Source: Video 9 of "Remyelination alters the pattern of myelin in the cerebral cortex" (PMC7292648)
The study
The authors image the somatosensory cortex of living, anaesthetised adult mice repeatedly by two-photon microscopy through a chronic cranial window. They feed 0.2% cuprizone, a copper chelator used to kill oligodendrocytes, for 3 weeks, return the mice to normal diet, and follow oligodendrocytes and individual myelin sheaths.

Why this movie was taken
It is an example from an analysis that sorts sheaths by how many neighbouring sheaths they have along the axon; the one followed here is "isolated" (no neighbour within 5 µm). The mouse is Mobp-EGFP: EGFP (white) marks oligodendrocyte cell bodies, processes and myelin sheaths; axons are not labelled. Single panel showing one region over time, with maximum intensity projections. Magenta is a tracing of the chosen sheath at baseline; green is a tracing made at 5 weeks recovery. Printed labels give the time point, from Baseline to 5 weeks recovery (about 8 weeks in total); sessions were 1 to 7 days apart. Scale bar 15 µm.

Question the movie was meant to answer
What happens to an isolated myelin sheath, and to its position, during cuprizone treatment and recovery?

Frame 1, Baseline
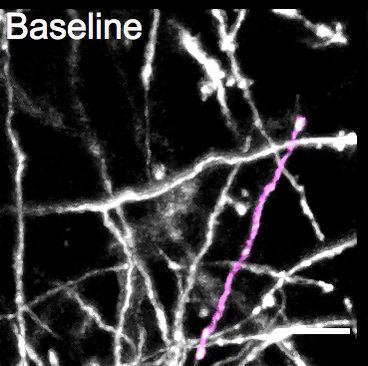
In this patch of adult somatosensory cortex, mature oligodendrocytes wrap axons in myelin, each cell extending fine processes to many separate sheaths. Each sheath insulates one stretch of axon, speeding conduction, and can help supply the axon with metabolites. Mobp-EGFP fills the oligodendrocyte cytoplasm, so sheaths appear as continuous tubes running in many directions, while axons and oligodendrocyte precursors remain unseen. Cortical myelin is often patchy, so many axons carry sheaths separated by long bare stretches.

The traced sheath is such a case: it spans about 55 µm, and neither end meets a partner sheath continuing along the same path; only a faint, short thread lies beyond the upper tip. Its bright tips probably reflect cytoplasm-rich paranodal loops, which anchor myelin to the axon. Other sheaths cross it in the projection, but crossing does not make them neighbours on its axon.

The system is intact now, with dense, mostly continuous sheaths and no widespread fragmentation; small bright swellings on some are compatible with cytoplasmic pockets in healthy myelin. Cuprizone will kill many oligodendrocytes, and losing the parent cell dooms its sheaths. Recovery then depends largely on precursors making new oligodendrocytes. The test is whether these can find and rewrap this same axonal stretch without adjacent myelin to mark it. After single-cell ablation in mouse cortex, isolated sheaths were restored in only about 28% of cases, against about 91% of sheaths in continuous myelin (PMC7525521).

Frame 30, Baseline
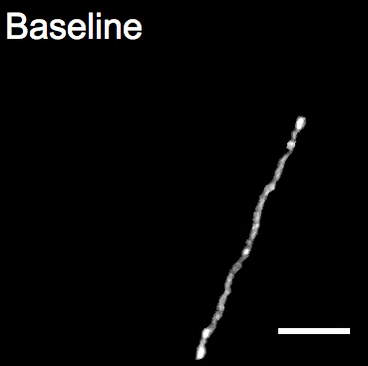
The tissue has not changed: this is still baseline, and the neighbouring oligodendrocytes and sheaths have been masked out of the image, not lost.

With the tracing gone, the chosen sheath shows its own EGFP signal. The oligodendrocyte's cytoplasm runs without a break along about 55 µm of axon, so the sheath is intact before cuprizone. Both tips are distinctly brighter than most of the shaft, which supports the earlier reading of cytoplasm-filled paranodal loops closing off each end. Dimmer stretches between them fit compact myelin, from which most cytoplasm is squeezed out, leaving EGFP in thin channels and small pockets. Some bright spots along the shaft are probably such pockets, so a slightly beaded profile belongs to this sheath in health, though the spot just inside the upper end lies where a thick sheath crossed and may include its signal.

The process linking this sheath to its parent cell is not shown, so that cell's fate cannot be followed here. The axon probably continues bare beyond both tips.

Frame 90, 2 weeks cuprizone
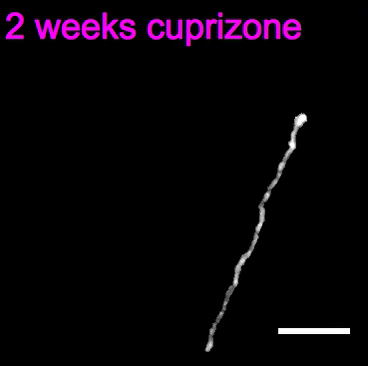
The sheath has survived two weeks of cuprizone. The oligodendrocyte still covers the same stretch of axon without a break, over about 54 µm against 55 µm at baseline, so neither end has clearly retracted and the position is still occupied.

Copper chelation is thought to injure oligodendrocytes largely through their mitochondria, and in this model cells often die only after a delay, with myelin breaking down later still. The parent cell is therefore probably still alive, or only recently failing; its sheath cannot tell these apart.

The shaft looks about a third thinner than at one week, and the lower tip has lost most of its bright bulb. This could mean the cell is losing cytoplasm from its channels and paranodal loops, an early sign of decline. The thick sheath that crosses it, followed in another movie of this same field, also thins and dims between these sessions, so the change is shared: either cuprizone affects sheaths across the field, or this session was imaged less brightly. The sheath is no more beaded than at baseline, and there are no gaps or fragments, so this is not demyelination.

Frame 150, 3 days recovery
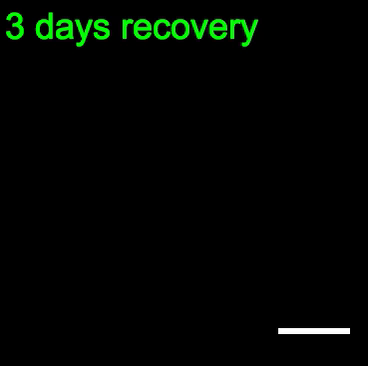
The oligodendrocyte's sheath has been lost, leaving this stretch of axon without EGFP-labelled myelin. At 3 weeks of cuprizone it still covered about 52 µm without a break, though its shaft had dimmed while both tips stayed bright; three days into recovery no sheath is shown. The panel is entirely masked, so the absence rests on the authors finding nothing to trace, but the sheath that crossed it is still faintly present at this session in another movie of the field, so a failed session does not explain the loss. The lower tip was bright again at 3 weeks, so its apparent loss of paranodal cytoplasm at 2 weeks was probably not a steady decline.

The crossing sheath also dimmed by 3 weeks, so the dimming could be a field-wide fall in EGFP or a dimmer session. Disappearance of the whole sheath between two sessions fits collapse of the parent cell better than gradual shortening from the ends, though the cell is masked out. In another cuprizone-treated field, several cell bodies lingered as rounded remnants after their surrounding sheaths had gone, so the parent could be dying rather than already dead. The timing, after the drug was withdrawn, fits delayed failure of injured cells. Microglia probably clear the debris, and because EGFP marks cytoplasm, unlabelled myelin membrane could outlast the signal. The axon probably persists, bare.

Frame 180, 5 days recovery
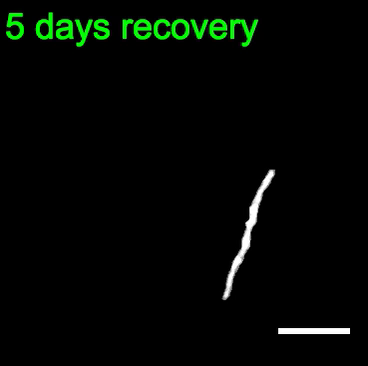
A new oligodendrocyte has probably begun to wrap this territory: two days after no sheath could be traced here, a continuous one about 29 µm long is present, against about 55 µm at baseline for the one that was lost. The sheath is much shorter, and far brighter than the fading original was at 3 weeks of cuprizone, so a new sheath is more likely than recovery of signal in the old one. Another movie of this field shows the same contrast at this session: a second new sheath, about 37 µm long, shines strongly while the old crossing sheath is faint and uneven. The masked-out parent cell would be needed to settle it.

In zebrafish, oligodendrocytes lay down nascent sheaths within hours, and these then lengthen or are withdrawn (PMC7523326). The thickened, uneven shaft fits young, cytoplasm-rich myelin not yet fully compacted, although crossing processes could add to it. The signal is saturated from end to end, so this session cannot show whether the tips have bright paranodal bulbs. If the sheath lies on the same axon, which is unlabelled, that axon survived and could be rewrapped without neighbouring myelin. Restoration would still be only partial, and whether the sheath stabilises and grows is open.

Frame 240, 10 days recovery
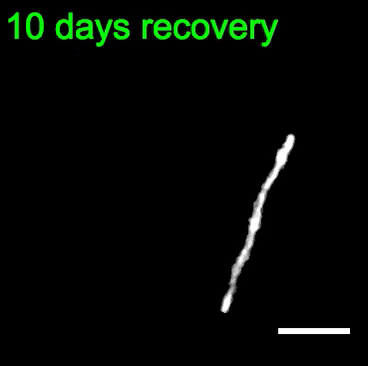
The oligodendrocyte is extending its new sheath, which lengthened from about 29 µm at 5 days to roughly 33 µm at 1 week and about 40 µm now, around 72% of the length lost. This growth of about 2 µm per day supports the reading of a young sheath rather than recovered signal in the old one. A second new sheath in this field, seen in another movie, also lengthens over these days, so the growth belongs to a wider wave of new myelin. Both ends advanced by about 2 µm in the first two days; most of the later gain is at the upper end. That split depends on image alignment, but the total does not. Each edge probably advances by adding membrane and shifting its paranodal loops along bare axon, where no neighbouring sheath would block it. Local axonal cues might make the ends advance unequally.

Maturation is harder to judge. The signal was saturated from end to end at 5 days and 1 week, so the bright tips now are not evidence that paranodal loops have newly filled. The lower shaft is somewhat dimmer than the tips, which could reflect compaction beginning to squeeze cytoplasm out, or a dimmer session. A thicker spot persists mid-shaft. Whether growth stops near the old boundaries remains open.

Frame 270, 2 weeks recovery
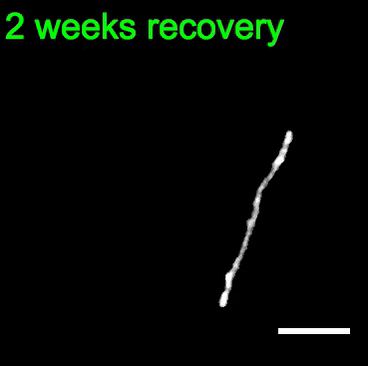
The oligodendrocyte has stopped lengthening its sheath, or nearly so: it still spans about 40 µm, as at 10 days, after gaining roughly 11 µm between days 5 and 10. Both ends lie within about a micrometre of their earlier places, and both shifted the same way, so this is alignment rather than growth. After single-cell ablation in mouse cortex, new sheaths likewise reached their final length rapidly (PMC7525521). With no close neighbour known on this axon at baseline, the limit is probably set by the cell itself or by axonal cues, leaving it about 15 µm short of the old sheath. A second new sheath in this field still gained about 5 µm over the same days, which hints that each sheath stops on its own schedule, if both belong to one cell.

The shaft has become thinner and dimmer, and its mid-shaft swelling has shrunk to a small bump, while both tips stay bright. This fits compaction squeezing cytoplasm out of the shaft and keeping it in paranodal loops. The second new sheath also thins and dims, which suits either shared maturation or a dimmer session, and the old sheath also dimmed before it was lost, so persistence is the test. The new bright spot inside the lower tip is probably a cytoplasmic pocket.

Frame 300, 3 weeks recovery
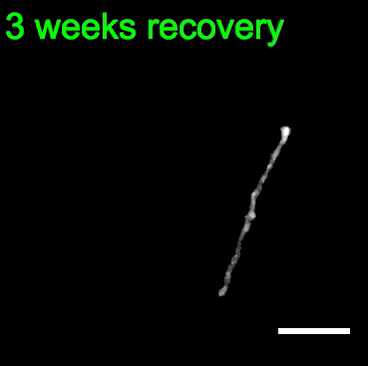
The oligodendrocyte is keeping its new sheath at a steady length: it spans about 38 µm without a gap, roughly a micrometre less than at two weeks and probably within measurement error. The mid-shaft bump moved the same way as both ends and lies at nearly the same distance from each, so most of the shift is alignment, not retraction. This supports the earlier view that elongation finished by about day 10, some 15 µm short of the old sheath.

The bright spots just inside the two ends are gone, as expected of transient cytoplasmic pockets, and the shaft is dimmer and slightly beaded. Continued compaction could explain this, but the second new sheath in this field dims by about as much between the same sessions, so a shared fall in EGFP level or a dimmer session is at least as likely. The upper tip stays bright while the lower has dimmed, perhaps through less paranodal cytoplasm or its depth in the tissue; the old sheath's lower tip also dimmed and recovered. The persistent bump, with a tiny side projection, might mark where the parent cell's process joins, or a crossing process.

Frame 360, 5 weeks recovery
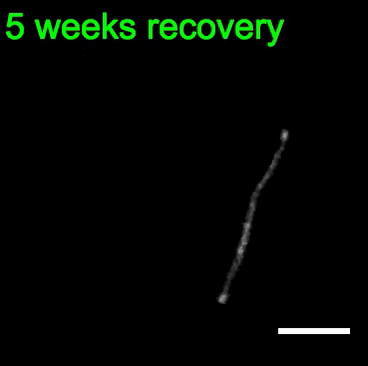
The oligodendrocyte is maintaining its replacement sheath, which has now lasted about a month since it appeared at day 5. It still spans roughly 38 to 39 µm without a gap, at four weeks as well as five, and keeps its gentle mid-shaft bend. This steadiness passes the persistence test and makes a final stretch back to the old 55 µm unlikely, at least within these five weeks.

The whole sheath is dimmer than at three weeks, tips included, but this says little about the myelin: another new sheath in the field, shown for this same session in another movie, appears brighter than at three weeks, so display or session differences dominate. The distribution along the sheath is more informative. The mid-shaft bump has spread into a broader, thicker stretch of roughly 10 µm just below the middle, about as bright as the tips, while the shaft nearer each end is thin and dim. Cytoplasm is therefore still unevenly held, perhaps where the parent cell's process feeds the sheath, although a crossing process could add to it. The lower tip again matches the upper, so its dimming at three weeks was not lasting paranodal loss.

Loss here was therefore followed by stable but partial replacement, apparently without a neighbouring sheath as a guide. Persistent axonal cues might mark the site, although the unlabelled axon's identity is still inferred.

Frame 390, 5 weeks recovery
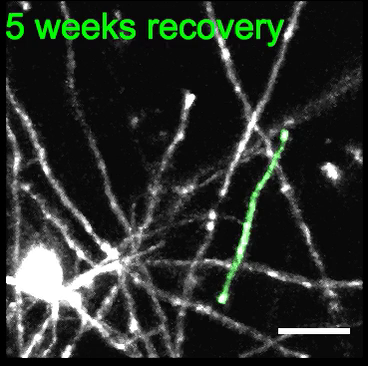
The sheath has not changed: this is the same session with the surrounding EGFP-labelled cells restored, and they show how it is probably supported. A large oligodendrocyte lies about 45 µm from its middle, and its thick proximal process branches toward many sheaths. One very thin branch arcs across and meets the traced sheath about 21 µm from the upper tip, just where the bump lay. This strengthens the earlier guess that the bump marks the junction with the parent cell, through which membrane and proteins would arrive, although depth is lost in the projection.

No oligodendrocyte body was visible at this place at baseline, so the cell is probably new. In other work, surviving oligodendrocytes add few sheaths, which also favours a precursor-derived cell, although the two projections may not cover exactly the same depth.

No sheath clearly continues along the path beyond either tip. A dim process passes near the upper tip but at a different angle, so the replacement still appears isolated. The cell has restored about 39 of the original 55 µm, without an evident neighbouring sheath as a guide.

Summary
Oligodendrocytes wrap axons in separate myelin sheaths, and each sheath depends on its parent cell. At baseline, one cell maintained an isolated sheath about 55 µm long. The sheath still covered its territory at 2 and 3 weeks of cuprizone (54 and 52 µm), though its shaft looked thinner and then dimmer, a change shared by a crossing sheath in the same field. It had disappeared by 3 days of recovery, fitting delayed death of an injured cell, although that death was not seen.

By day 5 a continuous, much brighter sheath of about 29 µm occupied the same path, probably made by an oligodendrocyte newly derived from a precursor. It lengthened to about 40 µm by day 10 (roughly 2 µm per day), then held at 38 to 40 µm to 5 weeks. Its shaft thinned after day 10, compatible with compaction, but a thicker mid-shaft stretch remained where a fine branch joins it. Brightness changes are weak evidence, because the early sessions are saturated and display level varies between sessions. The cell thus restored about 70% of the original length, apparently without neighbouring myelin as a guide.

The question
The isolated sheath was lost, and its position was then refilled by a shorter, lasting sheath. The movie answers this clearly for the sequence: the sheath is intact at baseline and through 3 weeks of cuprizone, absent at 3 days of recovery, present at 5 days, longer at 10 days and stable from 2 to 5 weeks. The 3-day panel is fully masked, so it shows the authors' finding rather than visible bare tissue; another movie of this field still shows the old crossing sheath at that session, so imaging had not failed. The baseline and final full-field frames support isolation before and after.

It answers only partly whether the same axon was rewrapped. The old and new paths match to within about a micrometre after alignment, but the axon is unlabelled and depth is lost. It also cannot prove that the sheath is new, because the parent cell was masked in between. One example cannot show how often isolated sheaths are replaced; after single-cell ablation in mouse cortex only about 28% were, against about 91% in continuous myelin (PMC7525521), so this may be a less common outcome.

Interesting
1. A large oligodendrocyte body at 5 weeks lies where none is visible at baseline, and a fine branch meets the replacement sheath at its long-lasting mid-shaft bump. By day 5 another movie of this field shows a second bright new sheath while the old crossing one is faint, as if one new cell, or several, arrived together. Confidence that the cell is new is moderate to high, but lower that it made both sheaths; unmasked stacks, or fate-mapped precursors, would test it.

2. The replacement falls short mainly at the lower end, by about 9 to 12 µm against about 3 to 5 µm at the upper. Local axonal cues might mark one boundary better, or the cell might limit total length. Partial repositioning fits other work, in which only about 30% of restored isolated sheaths regained their node positions (PMC7525521). Confidence is moderate for the asymmetry and low for its cause; labelling the axon and paranodal proteins such as Caspr would help.

3. Neighbouring territories fared differently. The thick sheath crossing the traced one at baseline outlasted it, then faded by 1 week of recovery and was not replaced, as another movie of the field shows, while a new sheath formed elsewhere. A nearby path now appears to have two sheaths meeting at a short gap, possibly a new node. Remodelling could therefore change the myelin pattern. Confidence is moderate for the lost sheath and low for the node; three-dimensional tracing with axon and nodal labels would test it.

